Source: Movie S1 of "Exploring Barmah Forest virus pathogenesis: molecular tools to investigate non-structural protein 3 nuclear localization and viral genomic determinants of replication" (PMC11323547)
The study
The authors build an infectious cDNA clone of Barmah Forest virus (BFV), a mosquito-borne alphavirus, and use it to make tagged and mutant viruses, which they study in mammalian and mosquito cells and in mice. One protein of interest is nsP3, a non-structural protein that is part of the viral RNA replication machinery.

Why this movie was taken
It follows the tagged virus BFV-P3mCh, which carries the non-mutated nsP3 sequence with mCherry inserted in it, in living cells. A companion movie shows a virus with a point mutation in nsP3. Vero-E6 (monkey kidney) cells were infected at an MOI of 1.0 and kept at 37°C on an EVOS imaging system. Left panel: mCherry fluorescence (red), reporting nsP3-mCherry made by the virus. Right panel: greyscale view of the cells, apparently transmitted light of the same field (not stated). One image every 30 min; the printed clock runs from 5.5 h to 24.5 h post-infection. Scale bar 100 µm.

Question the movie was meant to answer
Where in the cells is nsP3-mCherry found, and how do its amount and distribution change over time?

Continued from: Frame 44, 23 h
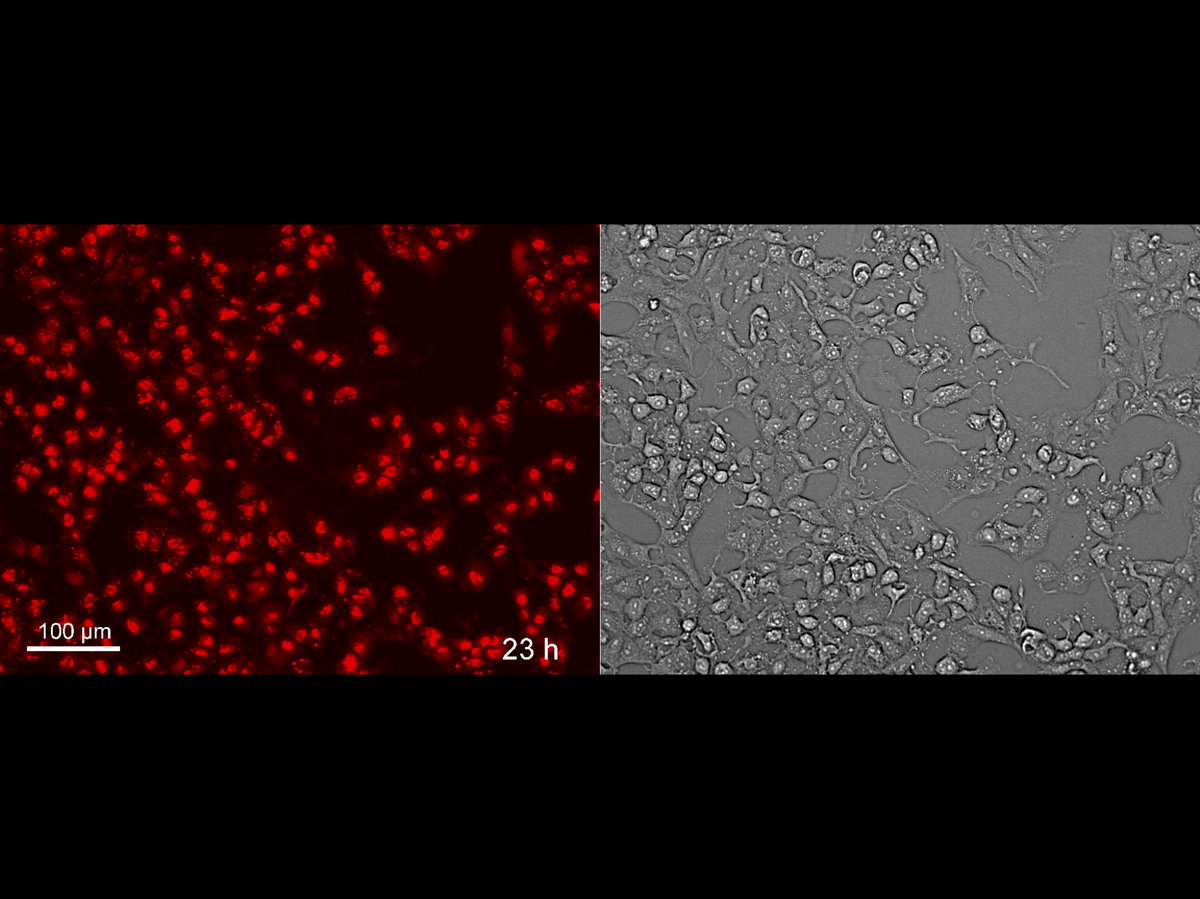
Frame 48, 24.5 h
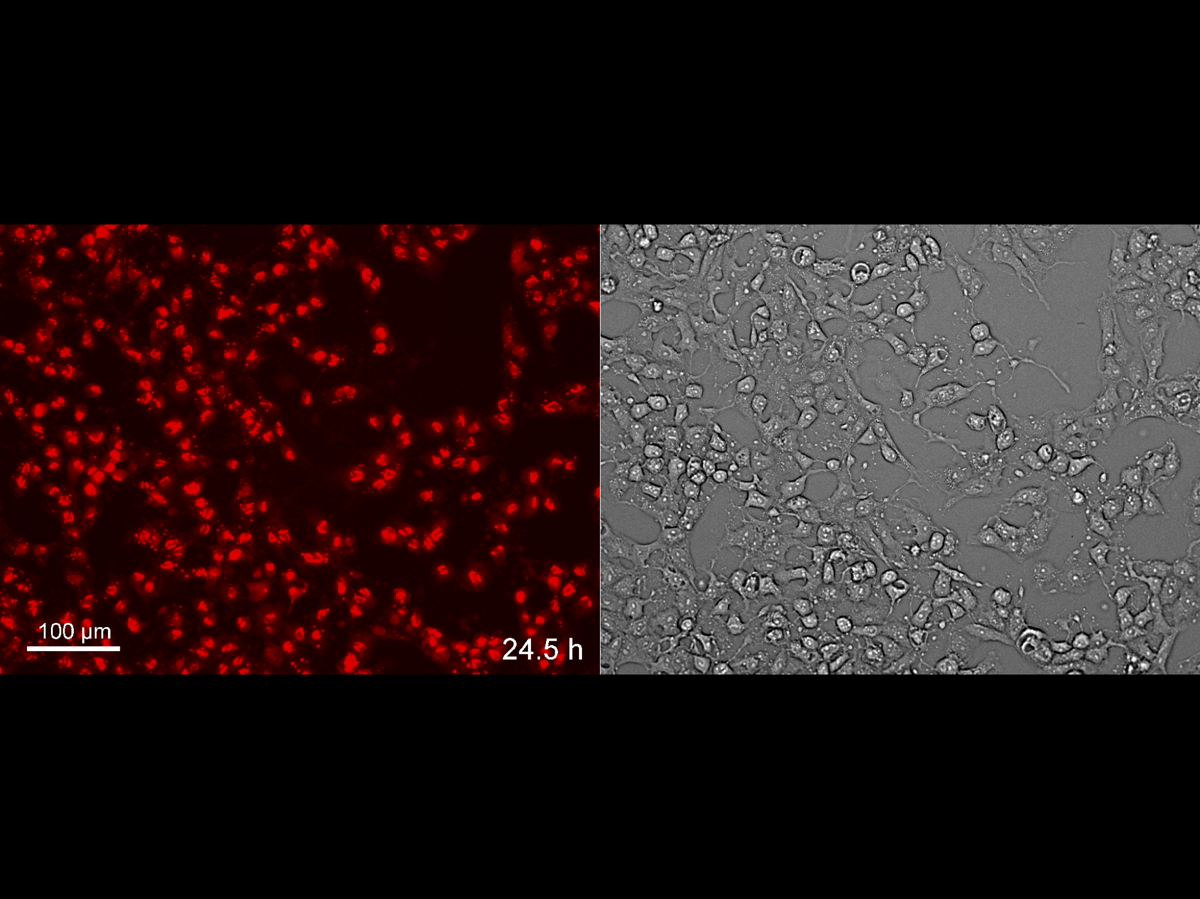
Barmah Forest virus infection is near a visible plateau: almost no new cells light up, total nsP3-mCherry signal is flat, and existing assemblies barely change. Late infections still progress slowly, as the elongated cells bordering the upper-right gap strengthen over their nuclei and gain spots. Nuclei without visible nsP3 are now rare; the remaining dark areas are mostly cell-free space. The few unlabelled cells may be uninfected or below detection; Vero cells lack the type I interferon genes (PMC4263300), so that defence is unlikely to come from them.

In older cells, horseshoes and paired bars in the nucleus and satellite spots in the cytoplasm keep their form through this interval, with only small shifts as cells move. Synthesis may have slowed or be balanced by turnover, although the brightest masses sit at the display ceiling, which could hide further accumulation.

Host cells in the left island stay compact and some neighbours contract a little more, yet most remain attached and fluorescent. Over this movie, nsP3 thus goes from scattered haze to a cytoplasmic granular pool and a large, structured, probably nuclear pool well before widespread cell loss.

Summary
Barmah Forest virus replicates in the cytoplasm of Vero-E6 cells. As in other alphaviruses, its RNA is translated into a polyprotein that yields nsP3, a replication protein that also gathers host partners in granules. At 5.5 h, about eleven cells show nsP3-mCherry. Onset is staggered: positives roughly double by 8 h, then rise about threefold by 10.5 h, probably mainly through late starters from the inoculum. From about 13 to 20 h, gaps within and around infected groups fill in, consistent with local second-round spread. In many cells an even haze resolves within 1 to 1.5 h into cytoplasmic spots and a bright, evenly filled nucleus; in many nuclei the signal later condenses into rings, horseshoes or paired bars that persist for hours. The monolayer initially tolerates this load, and at least two nsP3-positive cells appear to divide. From about 18 h, and most clearly after 21.5 h, nsP3-rich cells contract and round, probably from cytopathic stress. By 24.5 h recruitment has nearly stopped, but most cells remain attached.

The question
The movie answers this largely. Visible nsP3-mCherry rises from a few faint cells at 5.5 h to many by 10.5 h and most by 20.5 h, then plateaus, although display saturation may hide later increases in the brightest cells. Distribution changes from haze to two pools: cytoplasmic spots and a large central mass. The mass is about 13 µm wide, and nearly every one examined encloses a nucleolus in the transmitted-light view, so it is most likely nuclear. In the companion movie of the K1651D virus, many nuclei instead look like dim discs within hazy, spotted cytoplasm, so the central pool appears to depend on lysine 1651. This fits other work, in which transfected Barmah Forest nsP3 formed granules with G3BP, could be diffuse in the nucleus, and carried a predicted nuclear localization signal (PMC7905232). Without depth or a nuclear stain, cytoplasm over the nucleus cannot be fully excluded, and the spots cannot be assigned to replication complexes or G3BP-type granules.

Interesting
1. nsP3 appears to accumulate in the nucleus although viral RNA is copied in the cytoplasm. It could act on host gene expression, or be surplus protein carried in by its import signal. I am fairly confident of the location, not of any function. Confocal imaging with a nuclear stain, and host RNA synthesis compared between the two viruses, would test this.

2. Nuclear nsP3 often begins evenly spread and later forms rings, horseshoes or bars around the nucleolus, yet some nuclei stay evenly filled for hours. Condensation may need a threshold amount or a nuclear partner. I am moderately sure of the order; the cause is a guess. High-resolution imaging with nucleolar and lamin markers, plus photobleaching, would show where these structures sit and whether molecules exchange.

3. Infected cells with visible nsP3 can apparently still divide, so early rounding is not always damage, whereas the late rise in rounded cells is almost entirely nsP3-positive. Since nearly all cells are positive by then, cause is not proven. An uninfected control, a DNA stain and a death marker would separate division, stress and death.

